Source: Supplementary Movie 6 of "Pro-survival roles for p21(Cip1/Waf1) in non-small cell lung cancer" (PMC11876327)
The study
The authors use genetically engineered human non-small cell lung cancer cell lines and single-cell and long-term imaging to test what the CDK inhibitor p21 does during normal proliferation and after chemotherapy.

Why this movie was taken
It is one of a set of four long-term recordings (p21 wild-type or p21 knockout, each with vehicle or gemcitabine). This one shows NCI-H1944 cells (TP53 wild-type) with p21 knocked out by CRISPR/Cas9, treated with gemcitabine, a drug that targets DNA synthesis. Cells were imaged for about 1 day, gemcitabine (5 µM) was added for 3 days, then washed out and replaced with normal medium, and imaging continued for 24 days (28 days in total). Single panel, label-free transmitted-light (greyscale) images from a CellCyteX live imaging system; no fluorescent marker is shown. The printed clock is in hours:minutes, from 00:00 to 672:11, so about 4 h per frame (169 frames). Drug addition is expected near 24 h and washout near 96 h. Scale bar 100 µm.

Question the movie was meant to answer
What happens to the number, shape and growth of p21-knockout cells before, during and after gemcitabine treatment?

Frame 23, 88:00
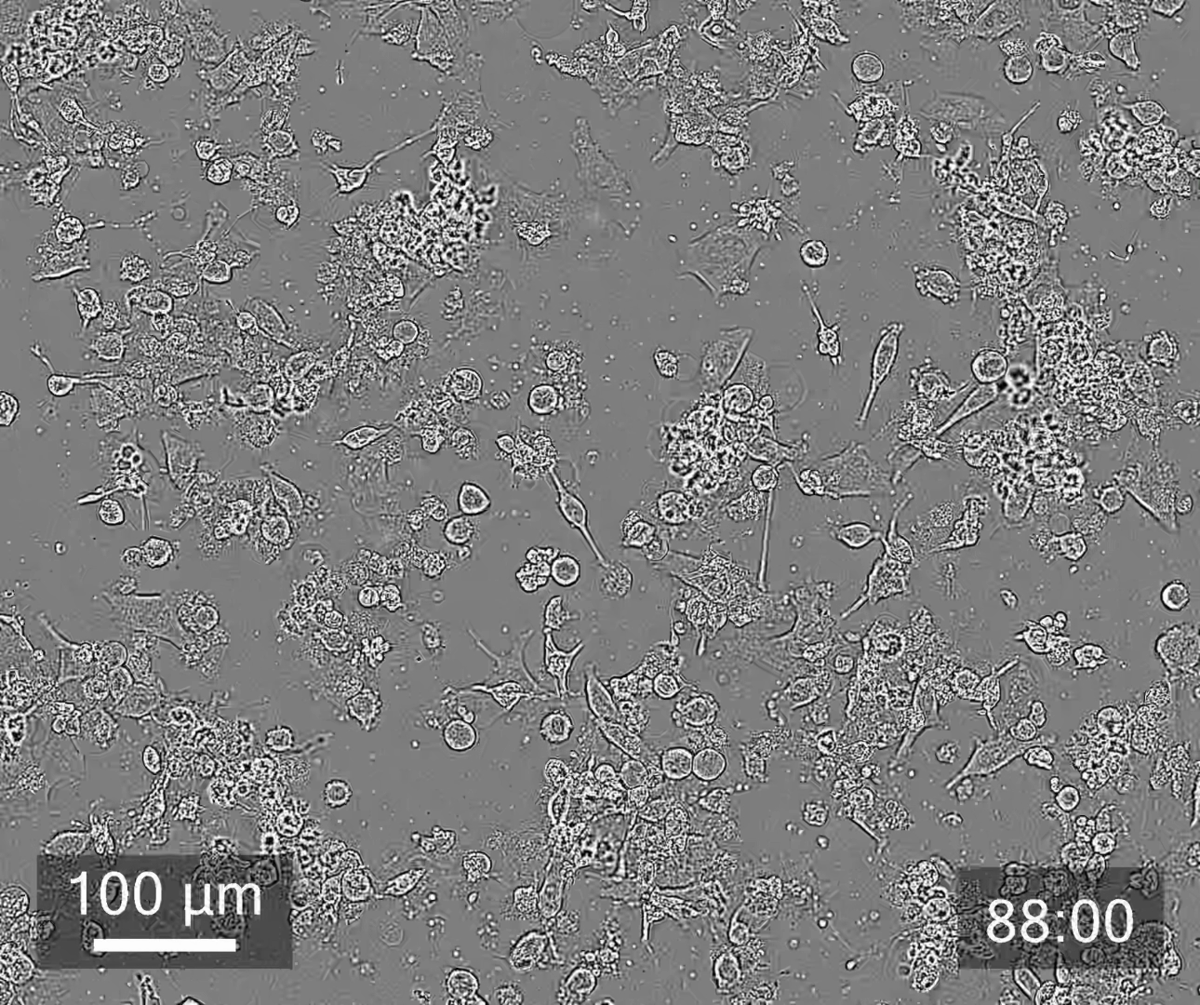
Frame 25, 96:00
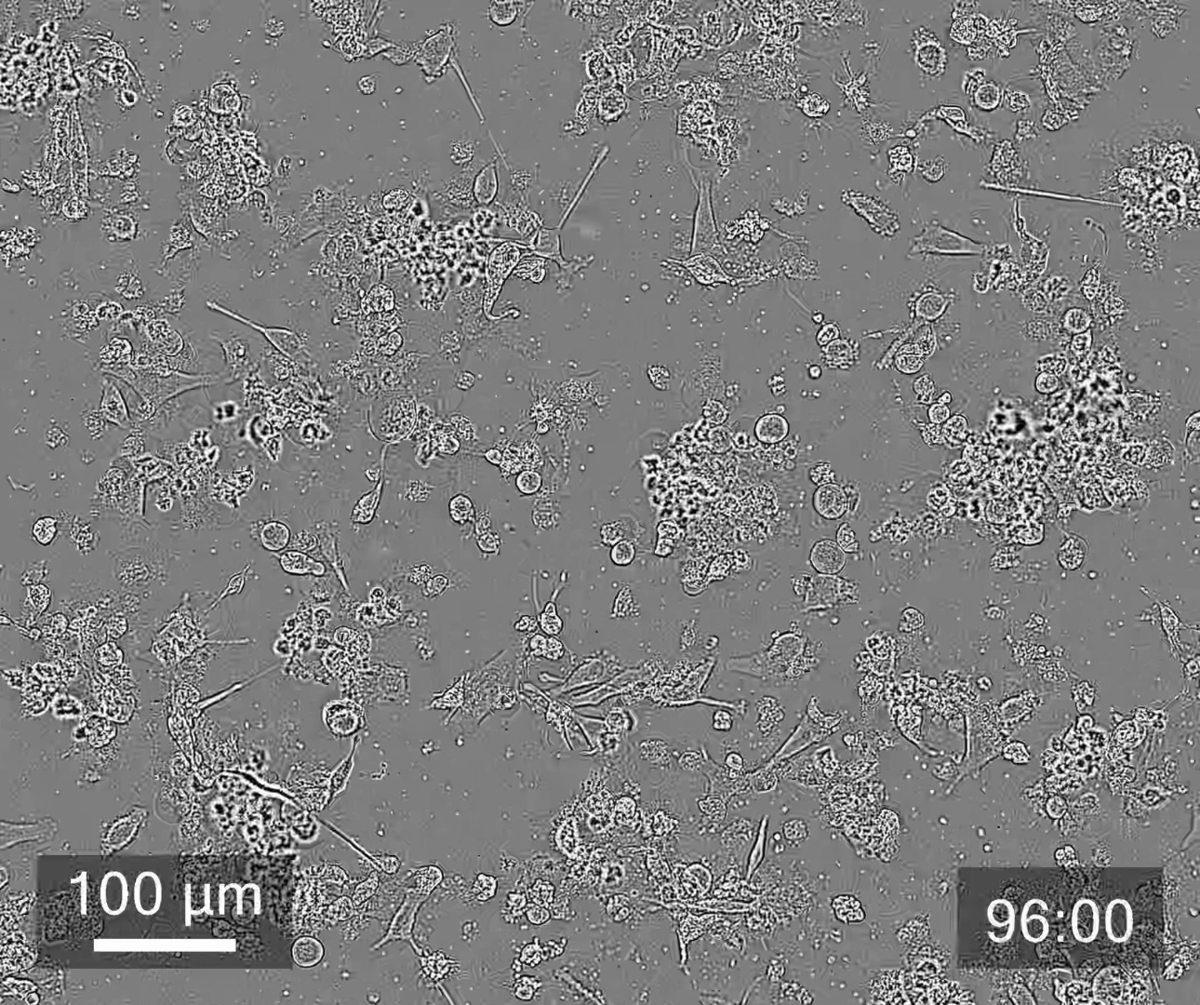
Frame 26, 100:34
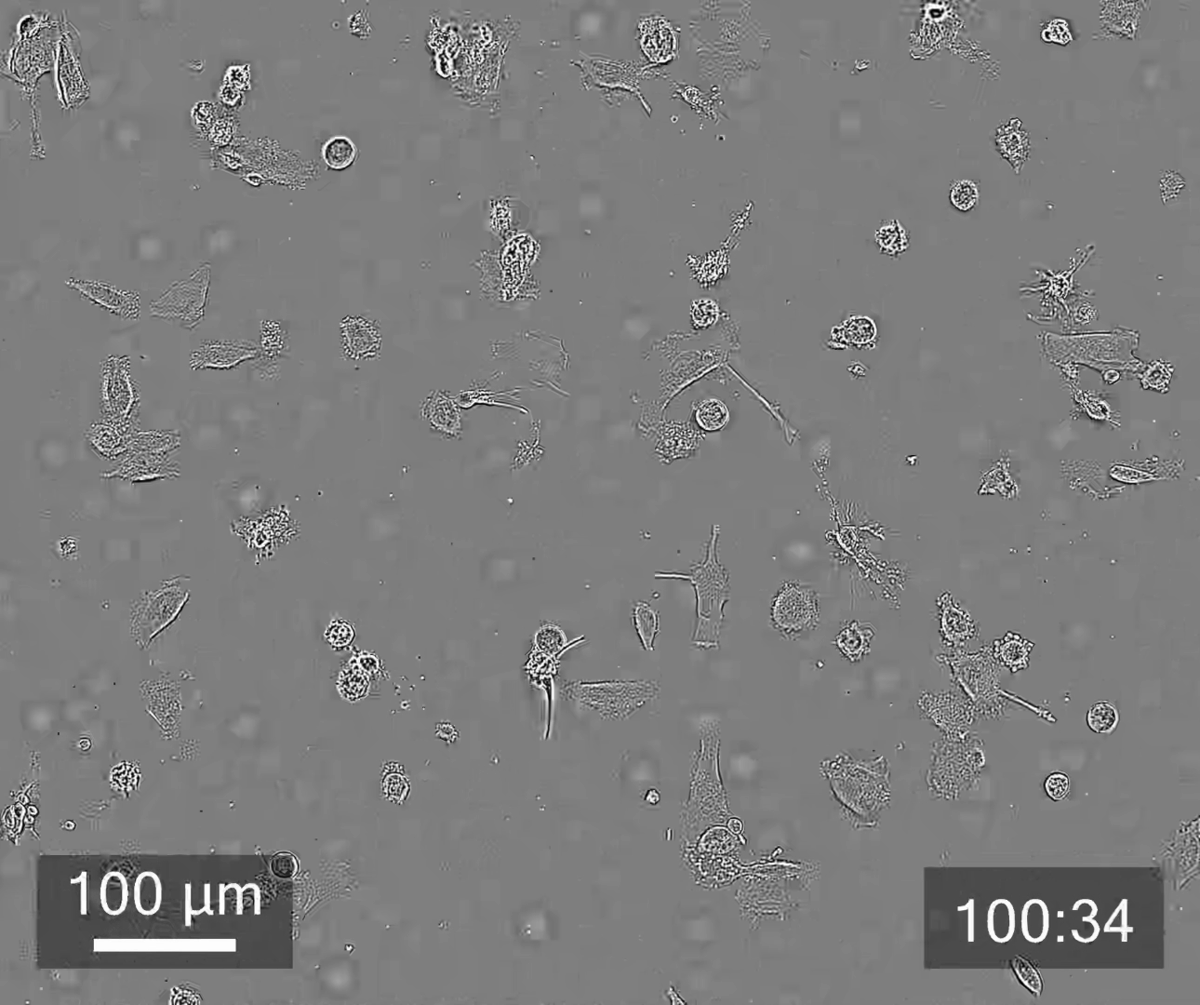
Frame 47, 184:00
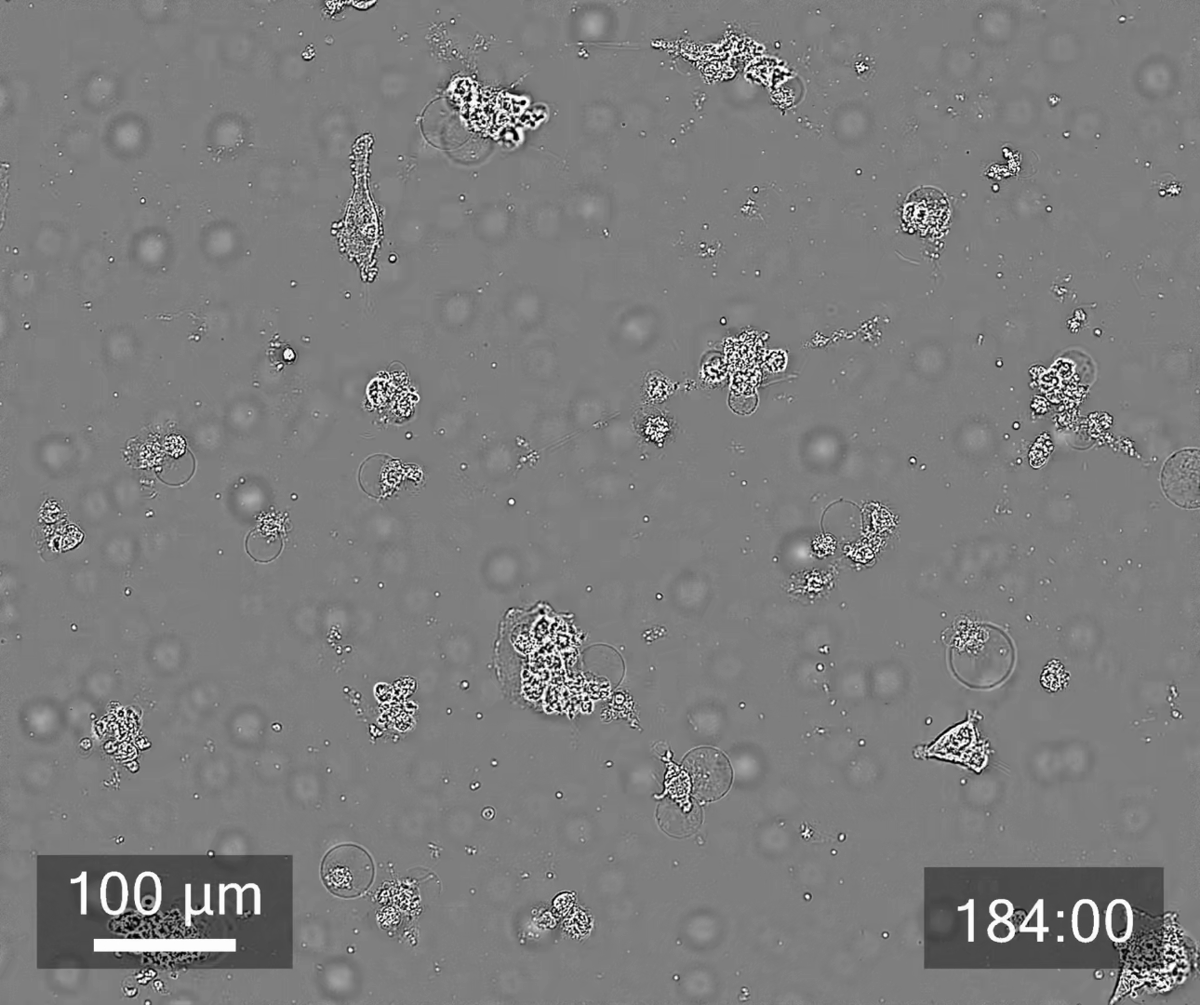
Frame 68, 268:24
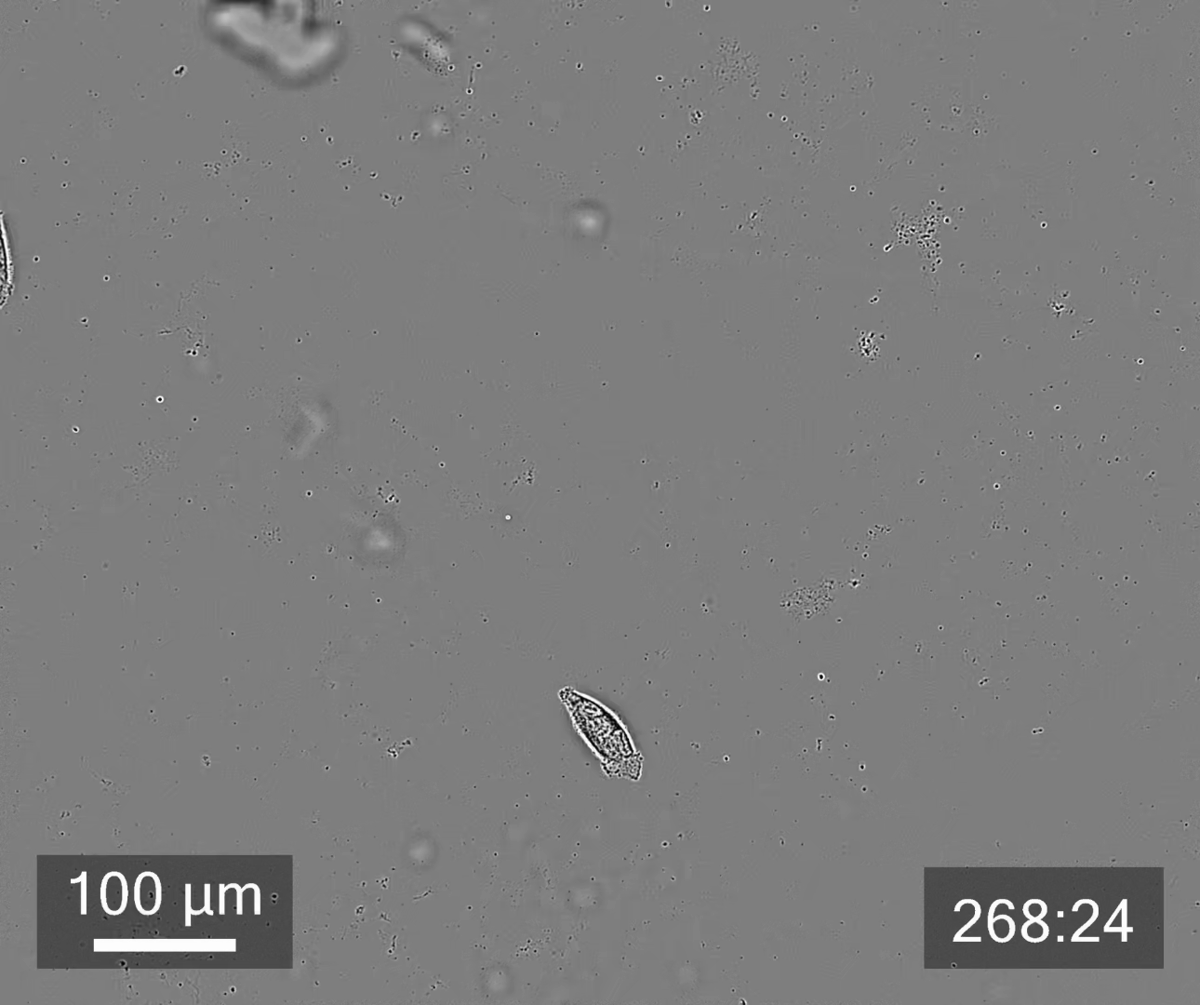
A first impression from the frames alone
A long-lived survivor gathers dead cells into one mass and crawls with it. Seen: from about 132-152 h a thin, moving lamella lies under a dark lobulated heap. Loose debris then becomes a compact mass (172-192 h) that shifts and changes outline through 248 h, while isolated remnants elsewhere stay fixed. After the second clearance one spindle cell remains near the site. Inference: a drug-damaged tumour cell is collecting or tethering corpses, and may be engulfing them. If so, corpse uptake could supply nutrients or nucleosides to one of the longest-lived cells in the field. Simple stickiness of dead material to a crawling cell is the main alternative, and the cell's identity across the wash is inferred.

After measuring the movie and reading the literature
Drug-damaged tumour cell carries heap of dead neighbours
In one field of gemcitabine-treated lung cancer cells, two crawling survivors each carried a heap of dead neighbours and, when one died, its heap joined the other's; whether the cells gather, eat or benefit from the dead is untested, and the last survivor lost its heap and stopped crawling within about a day.

What decides the reader's larger idea, that a survivor gathers or eats corpses and gains by it, cannot be tested here: no label, one image every four hours, and too few carriers. What can be said is narrower.

Almost all p21-knockout cells die around gemcitabine treatment, but a few still crawl. The first reader saw one under a heap of corpses, and that is real. In this region there were two carriers, each a thin spread cell with its own load. At 168-172 h one shrank and ballooned, and its load joined the other's (1 of 1 such death). The 'compact mass' is largely this merger. After jitter correction the merged heap moved 384 um over frames 46-67, while six chosen remnants stayed fixed.

Several measurements hold the story back. More than half of that path, about 203 um, came in the last five steps, when the carrier was rounding up. Heap motion did not clearly follow the lamella (mean cosine about 0.2). Heap area did not grow after 184 h. At least two remnants were touched by living cells and left in place. The dead carrier's corpse, fixed for about 80 h, was displaced once, by frame 67, but that frame falls just before the field is cleared and handling may have contributed.

It does not look like eating. The bodies stay discrete outside the cell, and between 264 and 268 h all debris disappears, presumably at a medium change, leaving a bare spindle with no large inclusion. A left-edge cell in the same place supports the same field; the central cell's identity is inferred. It was rounding before the clearance, blebbing by 280 h and never spread again. One loaded cell died early and one unloaded cell lasted to the clearance, so no survival benefit is shown.

It is unlikely to depend on p21 loss: in the one wild-type gemcitabine movie two heaps among living cells also merged. Vehicle movies are too crowded to judge.

Simple stickiness is the best reading; receptor-driven tethering is possible. The source text and legends examined do not mention it. Fig. 6b shows a low plateau ending at about 264 h, which in this movie is, by eye, mostly remnants. Nearest published work shows senescent tumour cells engulfing neighbours and necrotic fragments, but not intact apoptotic cells, feeding tumour cells and restoring PANC-1 growth in gemcitabine. What is left as new is an external heap carried for days and joined once by a dead carrier's load.

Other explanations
1) Whole-corpse engulfment as main process: about 10%. For: p53-wild-type senescent cancer cells do this elsewhere. Against: discrete bodies outside the outline; all cleared together; no large vacuole at frames 68-70 in 1 of 1 cell. No label, so small-fragment uptake is not excluded.
2) Active receptor-driven gathering or tethering: about 20%, overlapping with the best explanation. For: load retained for days. Against: no growth of the heap after 184 h, at least 2 remnants contacted and left; passive sticking predicts the same images.
3) Drift, convection or handling: below 3% for frames 34-62 (lamella present, neighbours fixed); about 15% as a contributor for frames 63-67, when the carrier was rounded and the clock irregular at frame 67.
4) Corpse-carrying prolongs survival: about 5%. For: the carrier outlived the unloaded top-left cell, dead by 232 h. Against: 1 of 2 central carriers died at 168-172 h; 1 unloaded left-edge cell lasted to 268 h; the remaining carrier was rounding before it lost its load. Too few to test.
5) p21-loss-specific: below 5%; heap merging also occurs in 1 wild-type movie.

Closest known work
Nearest opened: PMC9632905 (passages). Same: chemotherapy-treated, p53-wild-type tumour cells interact with whole neighbouring cells. Differs: labelled internalisation; its counts average out 'floating cellular debris and cells that were overtopped but never internalized', which is closer to what is seen here. Left as new: a heap carried for days outside the cell and joined by a dead carrier's load, seen once.
PMC7048872 (opened by passages): necrotic fragments restored PANC-1 growth in gemcitabine, so the nutrient/nucleotide idea is already tested; intact apoptotic cells were not consumed. Differs: no carrying.
Titles/abstracts only: PMC10669708 (vacuoles in senescent engulfing cells, none seen here), PMC3728300 (CD14 tethers apoptotic cells on non-myeloid cells; no transport), PMC5712531 (non-professional phagocytes), PMC6355061 (chemotherapy debris stimulates tumour growth). The searches were few and keyword-based.

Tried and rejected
Whole-field tracking jumped between objects and picked up printed labels; replaced by a dedicated heap track and template-matched remnants, which were hand-chosen. A check areas rejected for wrong scale. Lamella-versus-motion coupling: no clear result. Consumption from projected area: not measurable. Wild-type registration drifts, so only within-frame distances are quoted. Survival of carriers: too few, with counterexamples. Vehicle movies: too crowded. The reading of frames 65-67 as active pick-up of an anchored corpse was withdrawn to 'displaced once, cause unclear'. Literature searches for corpse transport or particle gathering: no direct match.

